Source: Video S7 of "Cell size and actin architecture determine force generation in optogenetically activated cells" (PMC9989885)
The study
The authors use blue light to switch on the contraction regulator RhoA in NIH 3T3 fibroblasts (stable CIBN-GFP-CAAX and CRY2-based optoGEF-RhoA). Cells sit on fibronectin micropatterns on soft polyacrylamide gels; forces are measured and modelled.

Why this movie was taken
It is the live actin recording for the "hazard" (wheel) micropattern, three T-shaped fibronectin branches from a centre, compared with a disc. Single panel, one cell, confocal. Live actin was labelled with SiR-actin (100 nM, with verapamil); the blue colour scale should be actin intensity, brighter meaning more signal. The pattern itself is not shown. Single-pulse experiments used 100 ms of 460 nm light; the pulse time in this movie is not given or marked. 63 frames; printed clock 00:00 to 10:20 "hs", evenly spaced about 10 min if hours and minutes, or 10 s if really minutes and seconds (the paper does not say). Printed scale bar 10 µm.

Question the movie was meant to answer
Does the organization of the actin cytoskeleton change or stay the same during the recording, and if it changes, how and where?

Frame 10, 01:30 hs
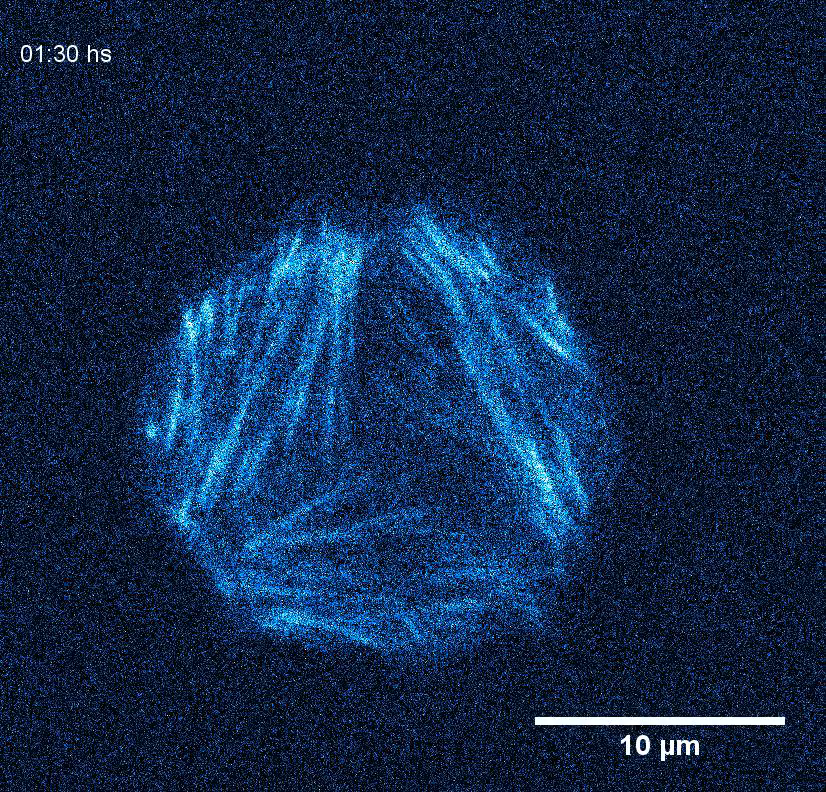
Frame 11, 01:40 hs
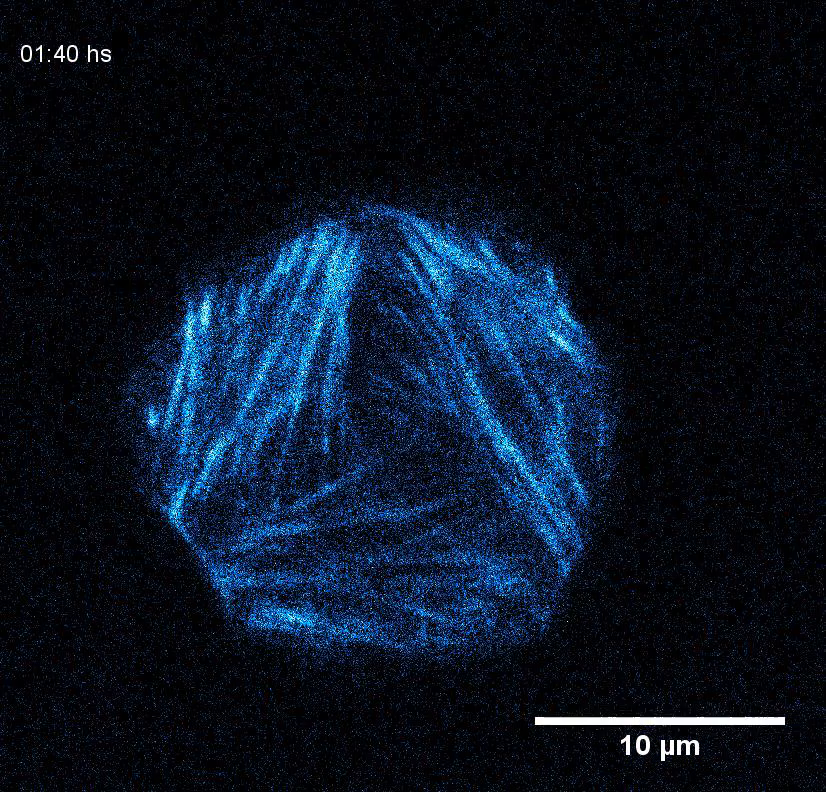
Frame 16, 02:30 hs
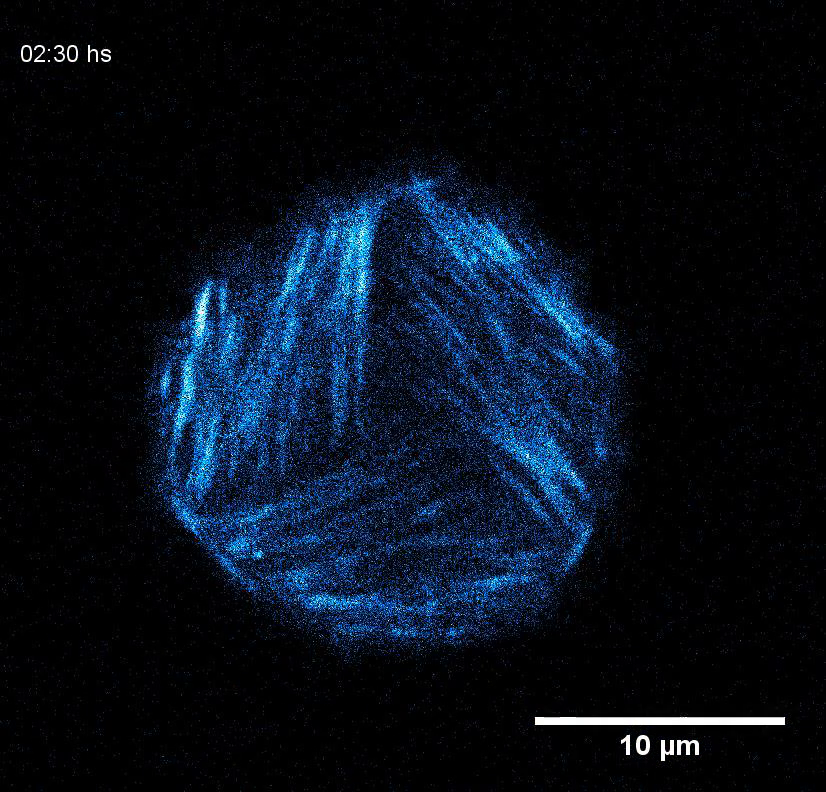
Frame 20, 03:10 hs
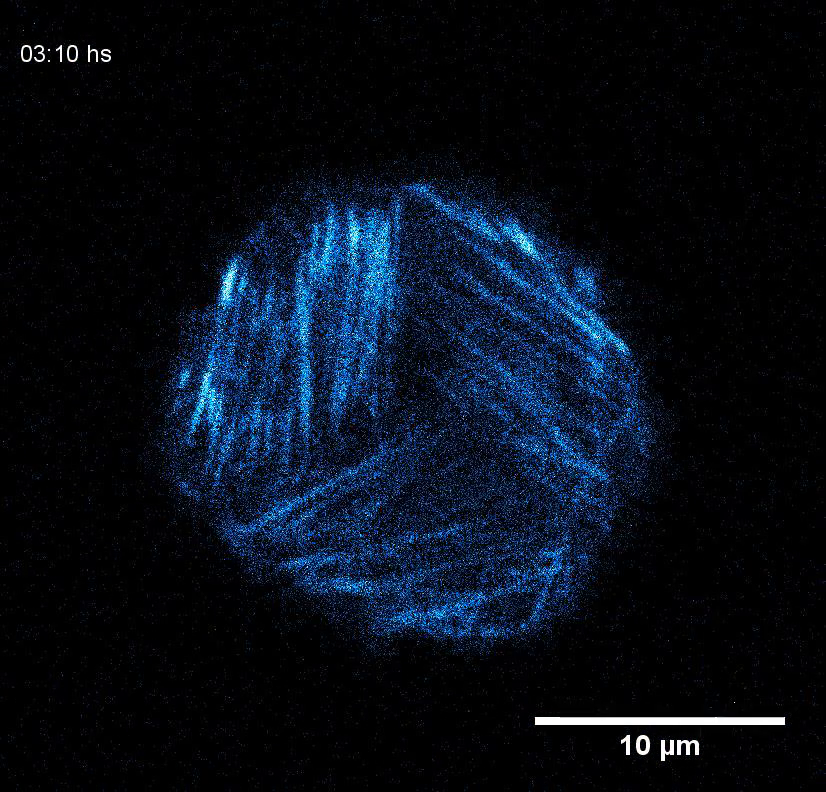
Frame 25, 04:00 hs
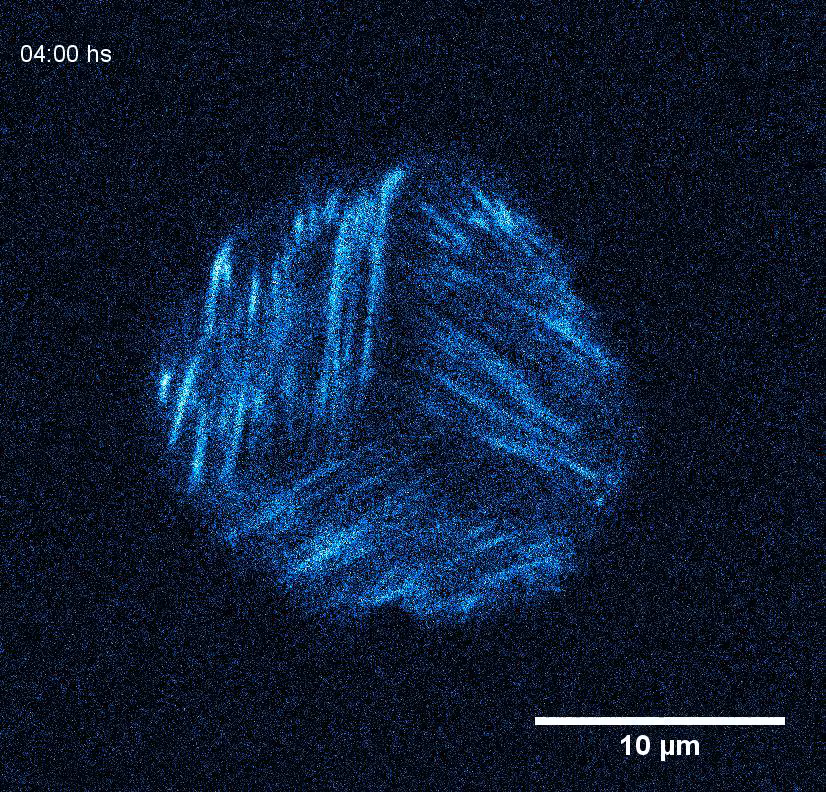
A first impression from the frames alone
A corner-to-corner triangle of fibres becomes a one-handed pinwheel. Seen: from about 02:00 to 03:50 all three families turn counter-clockwise as displayed, by roughly 15-20 degrees, while the corners, sector borders and outline do not rotate. The fibres go from bridging corners to lying more nearly along one neighbouring spoke, and the handedness is still present at 10:20. A threefold-symmetric adhesive pattern gives no obvious reason to prefer one hand. Known: fibroblasts on isotropic islands can show chiral tilting of radial fibres, with formins implicated. Inference: the gap-bridging network, which is not radial, may have an achiral triangular state that gives way to a chiral swirled one, with RhoA-formin activity as a possible but untested bias. A layout called 'unchanged' by its sectors would miss this.

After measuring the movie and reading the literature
Three actin fibre families turn together, once
In the one cell filmed on a three-armed adhesive pattern, three sets of actin fibres turned the same way by about 10-20 degrees within roughly an hour (if the clock is hours:minutes) and stayed tilted that way, while the cell's outline stayed put; why is untested.

What could not be tested comes first. The paper's movies contain one wheel-pattern actin cell, its fibronectin was not imaged, the viewing side is unknown and no light pulse is marked. The cause, and any preference for one hand, are therefore untested.

What is seen, in 1 of 1 cells and in 3 of 3 fibre families, is one coordinated turn. Measured from the line joining two corners, the mean tilt rises from about 8 to 24 degrees counter-clockwise as displayed, mostly in frames 14-18, about 40 minutes if the clock is hours and minutes. The families turn by about 11 (left), 20 (right) and 17 (bottom) degrees. Sector borders and outline do not turn with them, and area, sharpness and background are steady. Independently time-shifted families matched this in 0.7% of shifts, with a window chosen afterwards.

Several measurements narrow the first reader's account. The earlier state was not a clean mirror-symmetric triangle: inner fibres already leaned counter-clockwise, and the turn is mainly in the outer fibres. Frame-to-frame steps are not uniformly correlated during the event, and right and bottom anticorrelate. Afterwards the left family relaxes to about 15 degrees, and the bottom one climbs to about 41, drops to 13 and recovers. No family's mean tilt goes back past the chord.

Why one hand? The first reader leaned towards formin-type chirality, known from fibroblasts on discs. That remains possible. I put slightly more weight on geometry, at about 50%. Right and bottom families average about 28 degrees, near an arm 30 degrees from the chord. If each family claims a different arm, only all-left or all-right is possible. Against this, the left family averages only 19, the others at times pass 30, and signal beside the arms rose at two but fell at the third. Exclusion at the arms was not tested.

The parts of the paper I opened (Figs 3, 4 and S1, main text, supplement by keyword) do not report the turning. They describe three parallel domains, say actin does not change during photoactivation, which lasts minutes, and fix model fibres at -60, 0 and +60 degrees. The fixed wheel cell shown has mixed fans and no evident uniform pinwheel.

The nearest paper I opened, PMC6432717, shows coordinated one-handed tilting in fibroblasts on discs. What is left as new is one cell doing so with gap-spanning fibres on a three-armed pattern, which ten searches did not find. Counting hands in many such cells would decide.

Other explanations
(a) Intrinsic actin chirality (formin/alpha-actinin), about 30%. For: human fibroblasts on discs tilt radial fibres one way and stress fibres on ellipses are tilted relative to the long axis. Against: n = 1 cell, viewing side and flips unknown, no perturbation. Ellipse fibres tilt right of the long axis and this movie turns left of the chord as displayed; with unknown viewing side this neither supports nor excludes.
(b) Independent wandering that coincided, about 10-15%. For: families move independently at other times (step correlations -0.21 to 0.14) and R and B steps anticorrelate in the event (-0.64). Against: 0.7% in the shift test.
(c) Stage/image rotation, focal-plane switch or centre error, under 5% for the whole event: borders and outline do not turn with the fibres, sharpness is steady, outer-half results survive a centre shift. Single plane, so a gradual change of height is not fully excluded.
RhoA photoactivation as the trigger could combine with any of these and is untested. Raised background occurs in frames 2, 10-11, 25-28, 30-32 and 37, none in 13-20; its cause is unknown.

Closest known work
Nearest, PMC6432717 (passages read): in human fibroblasts on circular islands all radial fibres tilt CCW spontaneously, after about 6 h in a majority of cells, before a linear pattern. Same: coordinated one-handed tilting in a confined fibroblast over hours. Differs: radial fibres on a disc, many cells. Left as new: the same kind of turn in 1 cell, in gap-spanning families on a three-armed pattern.
PMC9922260 (passages read): mDia1, profilin1, CapZbeta and alpha-actinin1 affect the hand; on ellipses stress fibres tilt several degrees right of the long axis. Differs: smaller tilt, one domain.
PMC9203963 (passages read): adhesive-island layout steers adhesions and stress fibres; passages read describe no pinwheel.
Abstract only: PMC7357833 (contact guidance from gap avoidance); PMC12387757 (epithelial-cell chirality); PMC5477492 (local RhoA activation and stress-fibre flow).

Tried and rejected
Whole-image rotation, focus jump, repeated frames, background change and centre error as causes. Inner-half angle change as evidence of the event: depends on the centre. A centre-to-edge spread of the turn: suggested by B only, and not tested with a shifted centre. Arm-side intensity as proof of arm capture: up at two arms, down at one. Frame-by-frame coordination: not supported (0.25, 0.56, -0.64); coordination is over about 5 frames. Handedness of the fixed cell in Fig. 3a: too small and fanned to score. One validation print in a check ('val') accidentally measured the unrotated frame; only the ±20 degree test is used. Measured area is about 278 µm² by the printed bar against a nominal 1000 µm² pattern, so lengths from the bar are not used.

